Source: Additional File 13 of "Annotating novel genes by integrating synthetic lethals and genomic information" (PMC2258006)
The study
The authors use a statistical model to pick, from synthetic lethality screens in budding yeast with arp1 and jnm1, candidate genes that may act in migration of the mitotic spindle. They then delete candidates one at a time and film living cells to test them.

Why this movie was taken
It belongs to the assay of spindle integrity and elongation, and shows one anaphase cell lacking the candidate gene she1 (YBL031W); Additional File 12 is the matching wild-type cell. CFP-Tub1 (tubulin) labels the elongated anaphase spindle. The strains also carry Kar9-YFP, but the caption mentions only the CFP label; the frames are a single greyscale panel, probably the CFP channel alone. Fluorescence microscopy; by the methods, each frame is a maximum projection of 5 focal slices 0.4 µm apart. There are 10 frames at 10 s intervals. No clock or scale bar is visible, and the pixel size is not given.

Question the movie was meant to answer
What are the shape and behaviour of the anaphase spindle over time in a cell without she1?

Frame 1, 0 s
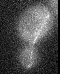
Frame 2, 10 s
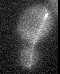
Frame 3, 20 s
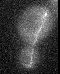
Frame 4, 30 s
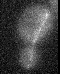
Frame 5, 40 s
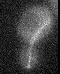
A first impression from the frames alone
The bend appears to travel along the spindle, which argues against a fixed break or hinge. Frames: the first slight turn lies at the neck. By 50-70 s the main turn is just inside the mother, and by 80-90 s it is further in. The straight part from the bud pole to the turn therefore lengthens while the arm beyond it shortens. With the bud pole fixed, the turn moves from the bud side of the spindle's original midpoint to its mother side. Inference: a fracture or single weak site should keep its distance from the bud pole unless that half elongates. A travelling turn fits a continuous flexible bundle whose neck part is held straight while its far end is dragged back. It could also fit sliding that lengthens the bud-side part while the mother side shortens. The turn is faint from 60 s, so its exact position is uncertain.

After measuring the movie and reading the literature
Spindle bend shifts; hinge not ruled out
In one yeast cell lacking She1, the sharpest bend of the dividing spindle shifts from the bud neck to a point inside the mother cell; the images mildly favour a moving bend over a fixed weak point but cannot settle it.

This budding yeast cell lacks She1, a microtubule-binding protein. Its long anaphase spindle runs from the bud, through the neck, into the mother. Over 90 s the bud pole stays put while the mother pole swings down and the spindle folds to about a right angle.

The first reader said the bend travels along the spindle and that this argues against a fixed break or hinge. In this one cell (1 of 1) the shift is real. Fitted as a single bend, its distance from the bud pole rises from 21-24 px (0-30 s) to 26 px (40 s), then 31-35 px (50-90 s), while the arm beyond it shrinks from 30 to 12 px. This is beyond resampling error, and cell drift is at most half a pixel. Tilt of the bud arm cannot explain it, because bud pole and neck stay still while the straight arm extends past the neck.

Whether this rules out a hinge cannot be settled. The early bend is a shallow 8-17 degree kink near the neck; the late one is a 53-88 degree fold inside the mother. They could be two bends. A model with a fixed neck kink and a fixed hinge, only the angles changing, scores nearly the same as a travelling bend, and simulated movies of it, read as one bend, reproduce most of the apparent travel.

I then tested whether the fits can tell the models apart. They can, weakly, and the result goes against my own earlier preference for the fixed hinge. Fixed-hinge simulations match the real fit difference in only 3 of 72 movies, while travelling-bend simulations include it comfortably. But those used positions taken from this same movie, all simulations are cleaner than the data, and curved arms or other hinge sites were not tried. The late creep from 31 to 35 px is within what a fixed hinge sometimes gives.

One measurement points the other way. From 60 s (4 of 10 frames) the signal 27-35 px from the bud pole falls to 0.5-0.7 of its flanks, where a uniform bent spindle gives 0.8-1.0. That suggests local thinning or partial breakage, though defocus could contribute.

The wild-type cell (1) shows no comparable fold, but it is dim. The paper already reports broken or bent she1 deletion spindles and calls this movie breakage; its cartoon puts the kink at the neck. PMC5584168 describes bending and breaking in metaphase she1 mutants. Only the measured shift is left as new. Its cause was not tested; bleached marks or a midzone label would decide.

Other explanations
1. Relay (about 35 %): a shallow kink at the neck straightens while a second bend opens at a roughly fixed weak or partly broken site, 31-35 px from the bud pole. For: reproduces most of the apparent travel; local dimming in frames 7-10. Against: the sharp and rounded fixed versions reach the real fit difference in only 3 of 72 simulated movies (0 of 22 in a check, 3 of 50). A relay whose second bend creeps from 31 to 35 px reaches it in 5 of 50. Curved arms and other hinge sites were not simulated.

2. Sliding that lengthens the bud-side part while the mother side shortens (about 15 %). For: total projected length falls about 14 %. Against: nothing direct; no midzone marker or bleach mark, so it is untested.

3. Tilt or projection alone (about 5 %). For: the mother arm could be foreshortened. Against: the straight arm extends well past the unmoving neck from the unmoving bud pole.

4. One fixed bend and no neck kink: scores 32.77 against 33.74 for the travelling bend; rejected.

5. Drift, repeated or spliced frames: rejected.

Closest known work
Nearest opened on the biology: PMC5584168 (passages). Metaphase-arrested she1 deletion spindles are bent or collapsed (32 %) or broken with a gap (11-12 %); breaks depend on dynein, bends do not (tested in she1-deltaN126). Bent spindles are arched interpolar microtubules that can buckle and collapse. Same: bending and breaking after She1 loss. Differs: short metaphase spindles; no tracking of a bend along an anaphase spindle in the passages read.

PMC2258006 (source; passages and Fig. 3 opened): broken or bent anaphase spindles in she1 deletion, same movie; bend position not measured.

PMC4290452 (passages opened): fission-yeast anaphase spindles buckle and break under compression; other species and question.

PMC5732302 (abstract opening only): She1 effects on dynein.

PMC1995735 (Wong 2007): tried, not available. Woodruff 2009 and 2010 known only as cited in PMC5584168.

Left as new: only the measured shift of bend position in one cell.

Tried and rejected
My first reading, that fixed kink plus hinge fits as well as travel, so a relay is likelier: weakened by the power test and withdrawn as the leading explanation. I had also described the two models as having equal freedom; the fixed model has two extra shared parameters. One fixed bend for all frames: rejected. Creep in frames 6-10 as independent proof of travel: not clear of noise. Bright midzone as a material marker: too noisy. Dimming purely from corner geometry: simulated, explains part, not all; defocus not excluded. Drift and repeated frames: excluded.

